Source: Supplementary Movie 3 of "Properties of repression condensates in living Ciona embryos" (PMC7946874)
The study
The authors electroporate fertilised eggs of the sea squirt Ciona intestinalis (type A, also called Ciona robusta) with plasmids encoding fluorescently tagged nuclear proteins, and film living embryos to examine how transcriptional repressors are distributed in the nucleus. Hes.a is a sequence-specific DNA-binding repressor that works with the corepressor Groucho.

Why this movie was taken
It follows the wild-type Hes.a protein through a full mitosis; a companion movie follows a DNA-binding mutant. Transgenes are driven by the Sox1/2/3 enhancer in ectodermal cells, beginning around the 110-cell stage. Green is Hes.a fused to mNeonGreen; magenta is histone H2B fused to mCherry, marking chromatin. No drug treatment is mentioned. It is a single merged view, a maximum intensity confocal projection. The printed clock is in minutes relative to metaphase (0), running from -12 to 28; the paper gives 6.6 s per frame for its time courses. Scale bar 2 µm.

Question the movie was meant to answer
How is Hes.a distributed in the nucleus, and does its distribution change, and when, as the cell goes through division?

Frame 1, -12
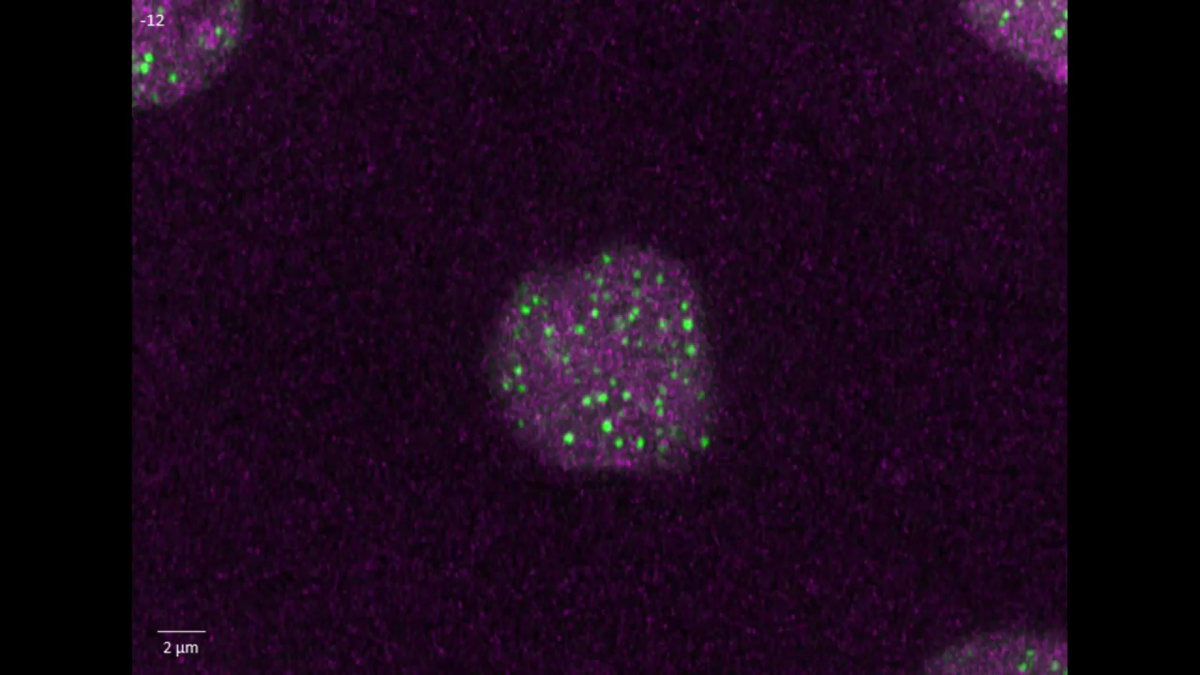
These are ectodermal cells of a young Ciona embryo, dividing quickly while they settle their fates. Hes.a helps by silencing genes: it binds specific DNA sequences and recruits the corepressor Groucho, which in other systems is linked to chromatin compaction and histone deacetylation. The Sox1/2/3 enhancer drives Hes.a-mNeonGreen here, in addition to any endogenous protein, while H2B-mCherry reports chromatin. Mitosis tests how the repressor is organised, because chromosomes condense, many transcription factors leave them, and the nuclear envelope usually opens, diluting nuclear proteins into the cytoplasm. The experiment asks whether Hes.a's arrangement survives this.

Twelve minutes before metaphase, the central cell still has an interphase-like nucleus, about 9 µm wide, with H2B spread through it as a fine grain and no resolved chromosomes. Hes.a is confined to the nucleus but not evenly: several dozen compact puncta of unequal brightness stand out from a weak diffuse pool. The neighbouring nuclei show puncta too, so the pattern is not peculiar to this cell. The puncta could be condensates, clusters on target genes, or partly a product of overexpression; one frame cannot separate these. Because the projection flattens depth, it also cannot show whether they sit at the nuclear edge or inside.

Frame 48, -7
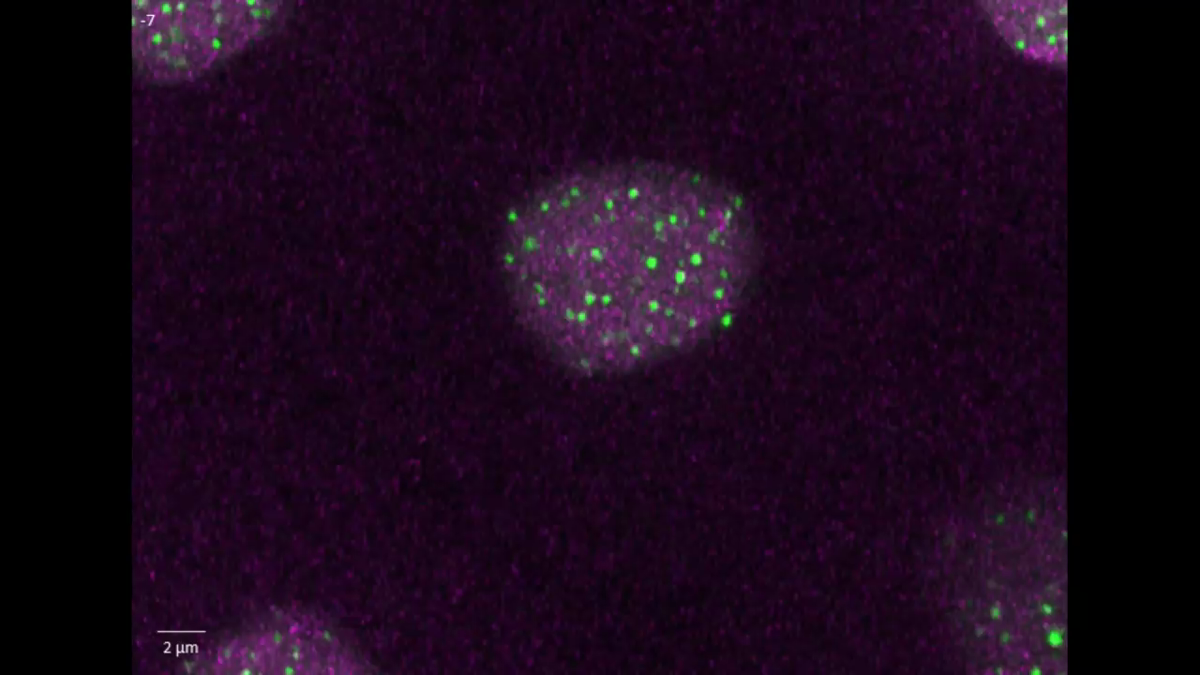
The cell is still holding its repressor in an interphase-like arrangement only seven minutes before metaphase. Hes.a remains in several dozen bright puncta above a weak nucleoplasmic pool, and neither that pool nor H2B has visibly spilled into the cytoplasm, so the nuclear envelope is probably still a working barrier. H2B stays finely grained with no resolved chromosomes. Condensation must therefore be compressed into the minutes ahead, as expected of fast embryonic cycles.

The puncta as a population are stable, but their layout is not: the pattern changes within about a minute, and individual puncta cannot be followed reliably. Nuclear rotation, chromatin motion or turnover of puncta could each explain this. The nucleus also shifts and becomes somewhat broader than tall, probably from cytoskeletal forces or tissue movement. Puncta number and brightness vary no more than between neighbouring moments, so there is no evidence yet of dissolution or fusion before mitosis.

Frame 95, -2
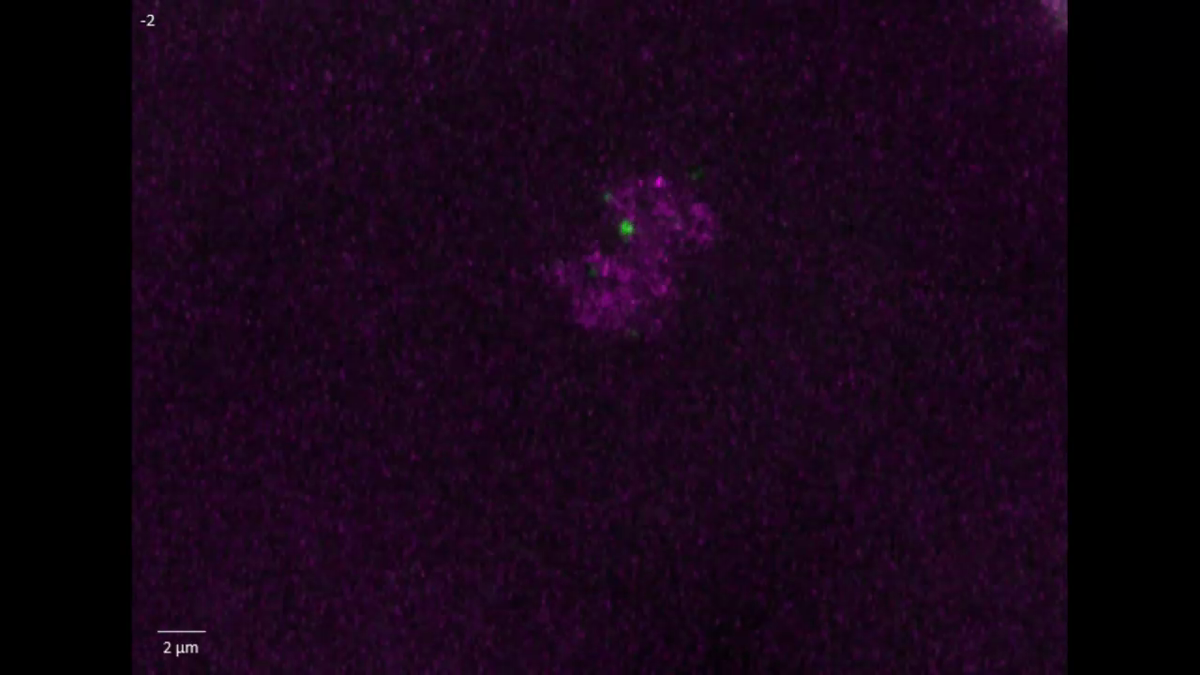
The cell is entering mitosis and taking its Hes.a assemblies apart over about four minutes. From roughly fifty, the puncta fall to about thirty by -5, twenty by -4 and ten to fifteen at -3, while the nuclear haze dims by about half and H2B by a fifth. The cytoplasm gains no visible Hes.a during this stage. Then, in about 40 seconds around the turn from -3 to -2, the remaining haze vanishes, H2B resolves into coarse condensed clumps and the weak cytoplasmic signal rises by about 40%. The envelope has therefore probably opened and let free Hes.a dilute into the cytoplasm. Most puncta loss precedes this spill, so breakdown cannot be its only cause, although some focal drift could add to the early dimming.

A likely trigger is mitotic kinase activity: in Drosophila, Cdk1 phosphorylates Groucho, which is largely phosphorylated and inactive as a corepressor at mitosis (PMC10281550). Compacting chromatin may also evict Hes.a.

As the envelope opens, two of the brightest puncta, about 2 µm apart, give way within half a minute to one punctum about 1.6 times as large and as bright as either. They probably coalesced, as droplets released from separate chromatin sites might, though overlap in the projection cannot be excluded. The merged punctum soon dims too, and with a few faint remnants it cannot hold the earlier population.

The nucleus also elongates and becomes indented, leaving notched chromatin, perhaps because spindle microtubules press on it.

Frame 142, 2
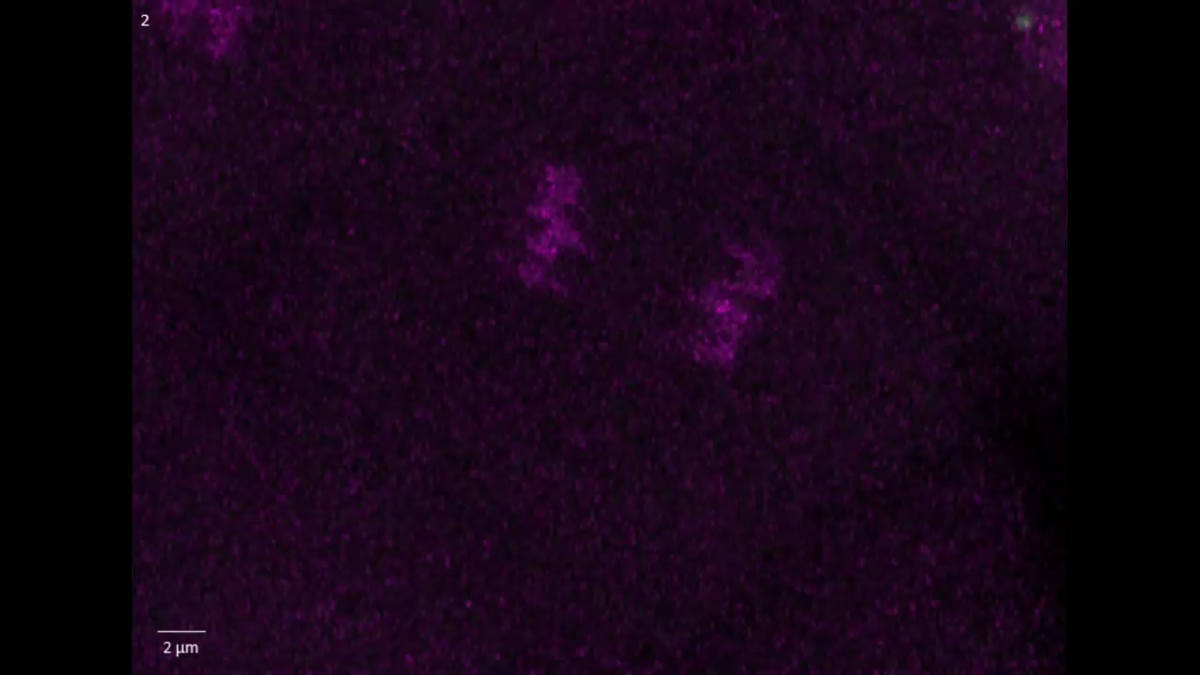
The cell aligns its chromosomes, then separates them, and loses its last visible Hes.a assembly along the way. H2B chromatin narrows into a plate about 8 µm long by clock 0 as spindle forces balance. It is still a single plate early in 1, then splits, and by 2 two chromatid sets lie about 8 µm apart. In other systems, APC/C triggers this switch by freeing separase to cut cohesin.

The surviving Hes.a punctum is not held by the chromosomes. It drifts clear of the chromatin by more than 1 µm around -1, comes back to the plate's edge by 0, and stays between the sets as they part. It dims unevenly but steadily, to less than half by 0 and to a trace by 2, then disappears, as expected of a leftover droplet dissolving into cytoplasm that now contains little Hes.a. Neither set carries visible Hes.a, so detectable puncta are not inherited on chromosomes, although sparse bound molecules could escape detection.

The cytoplasm keeps the weak Hes.a signal it gained when the envelope opened, which favours dilution for most of the protein, though some degradation remains possible. A neighbouring nucleus, whose H2B is only now condensing, still shows a Hes.a spot at 2, which argues against bleaching alone.

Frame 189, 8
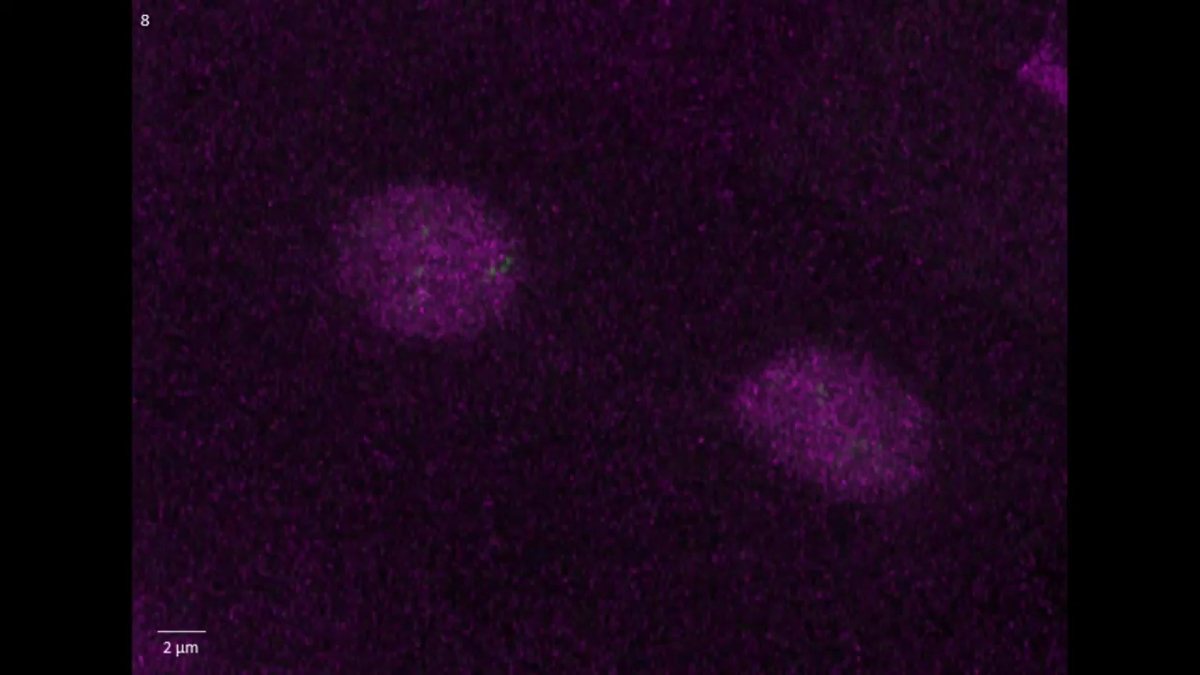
The daughters are leaving mitosis and rebuilding nuclei, and Hes.a returns as soon as the chromatin has relaxed. Each H2B set loosens from about clock 3-4, rounds into a finely grained nucleus by 6, then swells to roughly 6-8 µm across as the sisters move to about 18 µm apart. A furrow lying between them from 4, clearest at 5, carries even less Hes.a signal than the cells on either side, so it is probably the cleavage gap between two bodies of cytoplasm that still hold diluted protein. Falling Cdk1 activity and phosphatases drive this exit in other systems, and import through a resealed envelope would explain the swelling.

Hes.a follows in two closely spaced steps: a weak nuclear haze between 5 and 6, then within about a minute the first faint puncta, before the clock reaches 7. Both sisters form them almost together. In one, a small group at the nuclear edge persists to 8, by which time each nucleus holds a few. That order suggests the puncta assemble anew once imported protein is concentrated enough or its DNA sites reopen. Such a quick return favours reimport of diluted protein over complete degradation, though newly made Hes.a could contribute.

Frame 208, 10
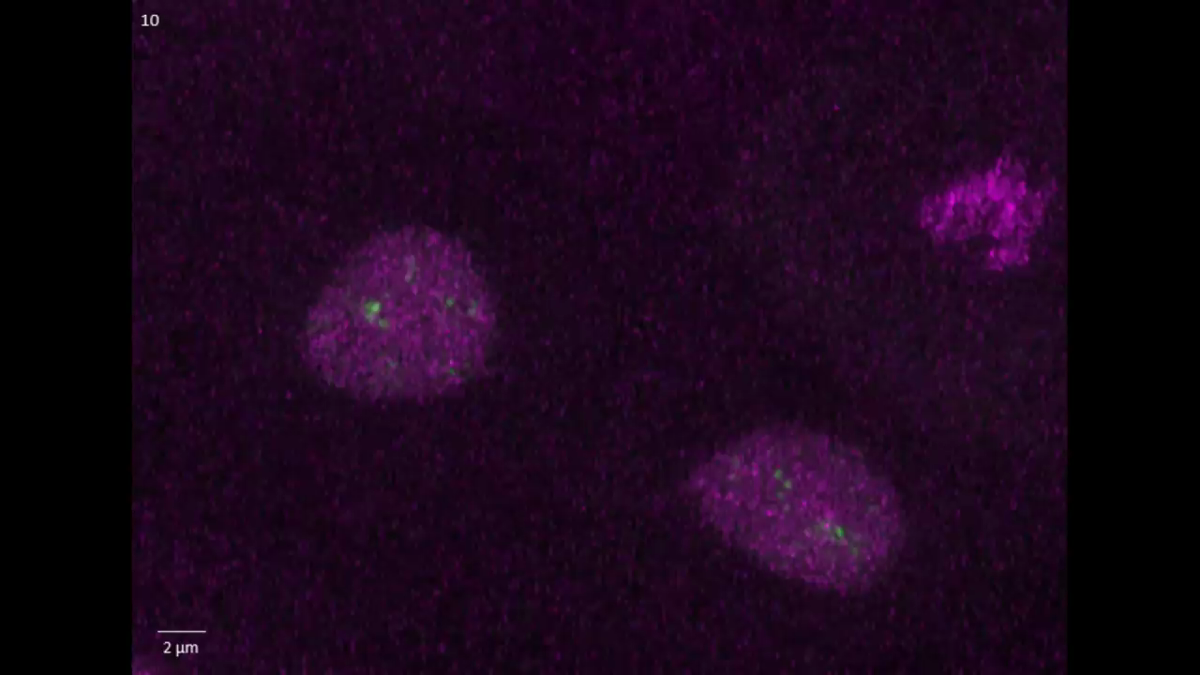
Both daughters are now enlarging their Hes.a assemblies in step. Until about clock 9 most puncta are faint and many come and go, as if early clusters were unstable or drifting through focus, but a group at the edge of one sister stays recognisable throughout. They then brighten, and by 10 each sister holds roughly five to ten, some in tight groups, against several dozen in the mother. The nuclei swell slightly, to about 8 µm long, and their diffuse Hes.a keeps rising while H2B stays finely grained, consistent with continuing import. Growth from few, dim puncta supports new assembly as nuclear Hes.a rises, probably by nucleation at DNA sites, though simple concentration-driven condensation would look similar.

A neighbouring cell provides a useful contrast: its H2B is still a compact, bright, elongated mass with no visible Hes.a puncta at 9, then begins to broaden and loosen by 10 instead of narrowing into a plate. It is therefore probably finishing mitosis a few minutes behind the daughters, and it repeats their pattern of condensed chromatin without Hes.a assemblies. That two cells in one tissue differ in phase points to control by each cell's own cycle, not an embryo-wide signal.

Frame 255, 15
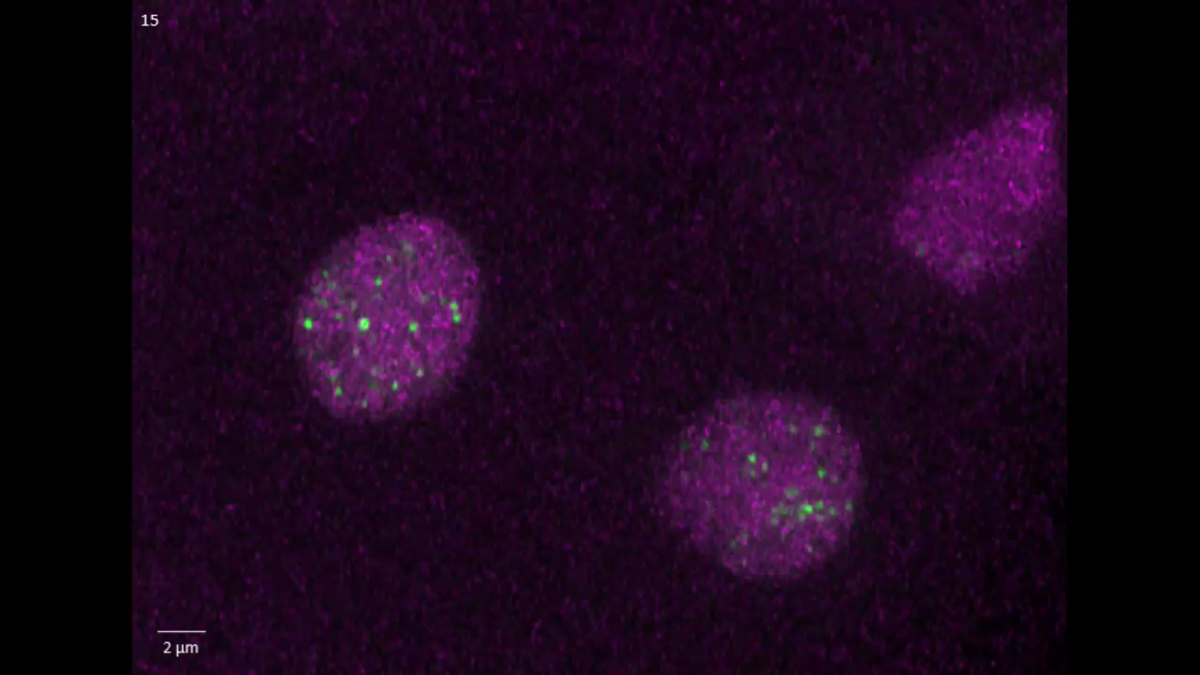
Both daughters are now building up their Hes.a assemblies, first by adding sites and then by enlarging them. From five to ten puncta at clock 10, each sister reaches roughly fifteen to twenty by 12; the number then rises only slightly, to a little over twenty at 15, while more of them become bright. The nuclei round up by about 11 but stay near 8 µm across after 12, so puncta accumulate without obvious further swelling. Continued import or new synthesis probably supplies the protein.

The layout differs between sisters. One scatters its puncta and seems to keep a bright one at the nuclear edge from 12 to 15; the other keeps a crowded row in one region. Such persistence suggests anchoring, perhaps to a chromatin domain rich in binding sites, though stable condensates could look similar.

The neighbour's condensed H2B opens by about 12-13 into a larger, finely grained nucleus, completing its exit from mitosis. A weak Hes.a haze returns there from about 13, but puncta are still barely detectable, again lagging chromatin relaxation.

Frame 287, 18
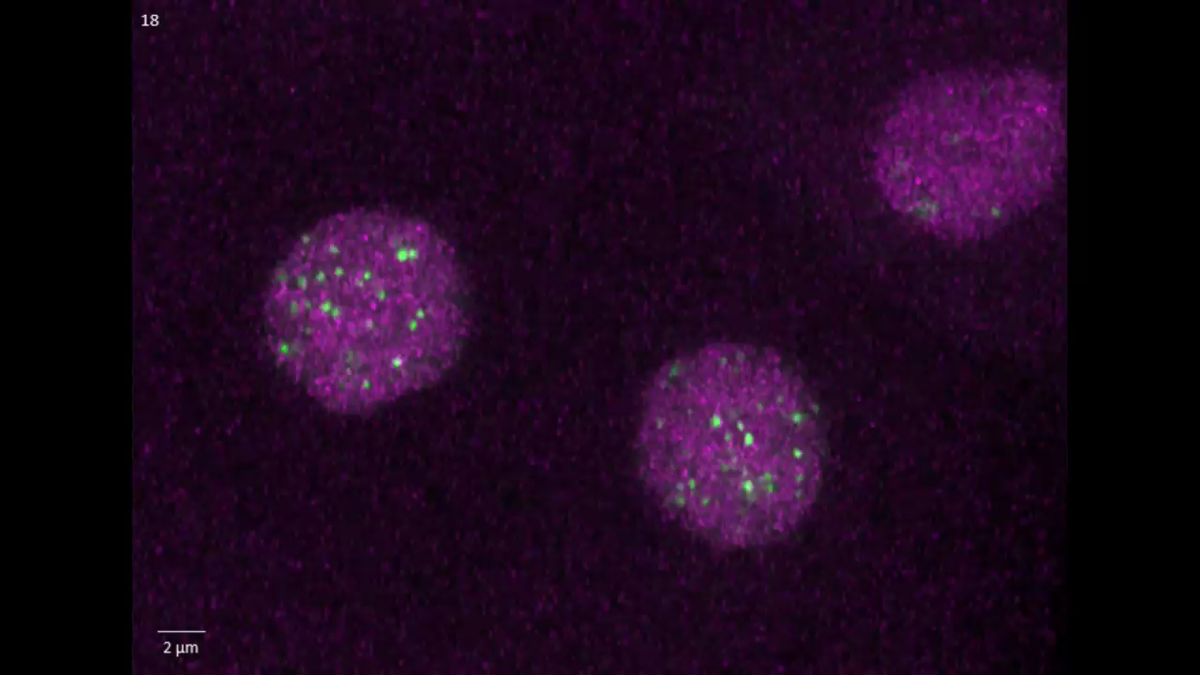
The daughters are still strengthening their Hes.a assemblies, but not in the same way. One sister stays near twenty-five puncta and mainly brightens those it has; the other, which had a crowded row, climbs from about twenty to thirty between 16 and 18 and roughly doubles its bright ones. Both remain below the mother's number. Diffuse nuclear Hes.a also keeps rising while the nuclei stay near 8 µm across, so incoming Hes.a is probably feeding existing and new assemblies, although flicker makes the counts rough.

In the first sister, a pair near the nuclear edge resolves now as one spot, now as two, from 16 to 18 without lasting fusion, as expected if each is tethered to its own chromatin site. Nearby, others gather from a short chain at 16 into a compact cluster by 17, then appear separate again within a minute. That looks more like mobile chromatin bringing sites together than irreversible droplet fusion, but overlap in the projection could mimic it. The other sister's crowded row also becomes less distinct by 18, so that domain is not rigid.

The neighbour's nucleus rounds up and its first clear puncta appear by 17-18, minutes after its chromatin loosened, repeating the daughters' sequence.

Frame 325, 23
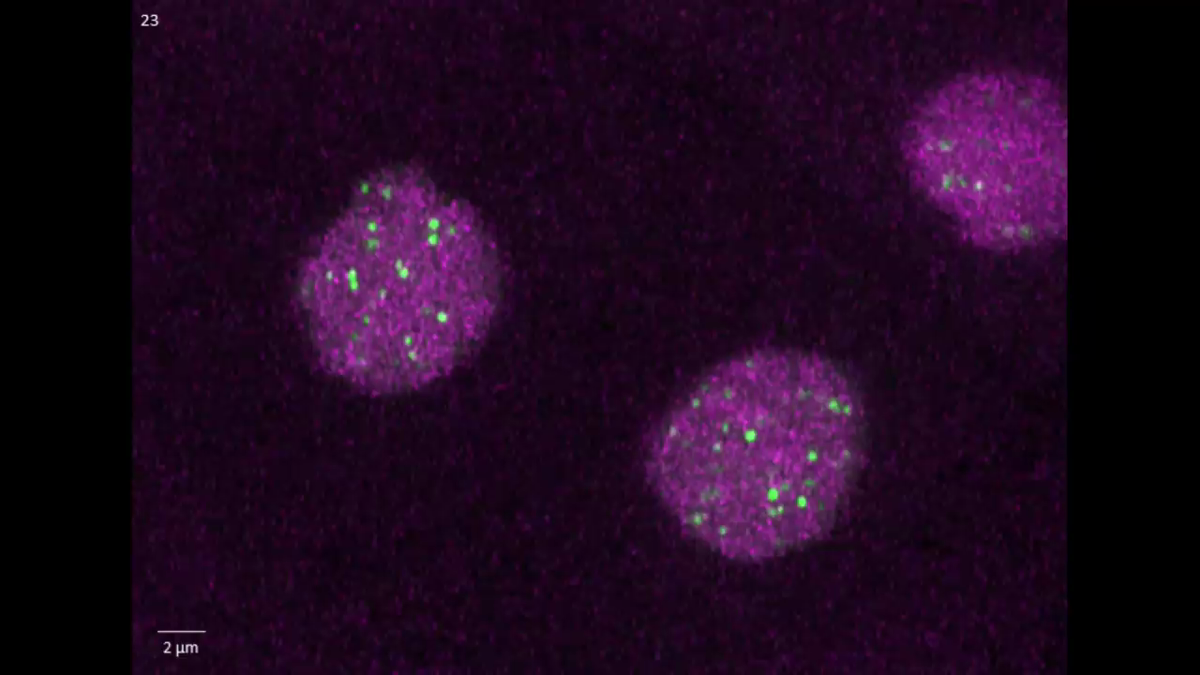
The daughters are approaching an interphase-like steady state, maintaining and redistributing Hes.a assemblies with little net gain. From clock 18 to 23 one sister drifts from about twenty-five puncta to about twenty and the other holds about thirty, both still below the mother's number. Diffuse nuclear Hes.a continues to rise slowly, so protein is still arriving although puncta are not multiplying. The sister with more puncta also enlarges, to about 9 µm long. H2B stays finely grained, so neither shows signs of condensing again.

In that larger nucleus, about four bright puncta appear to keep a similar arrangement from 21 to 23 while the nucleus shifts and turns. This favours attachment to a shared chromatin framework, although identities are uncertain in a projection. The other sister develops a lobe at one end by 23, containing both H2B and Hes.a puncta; cytoskeletal forces probably deform the nucleus and carry chromatin and assemblies together. Its several close pairs could be neighbouring binding sites, replicated loci or overlap.

The neighbour gains clearer puncta, reaching roughly eight bright ones by 23, so its rebuilding continues on its own later schedule.

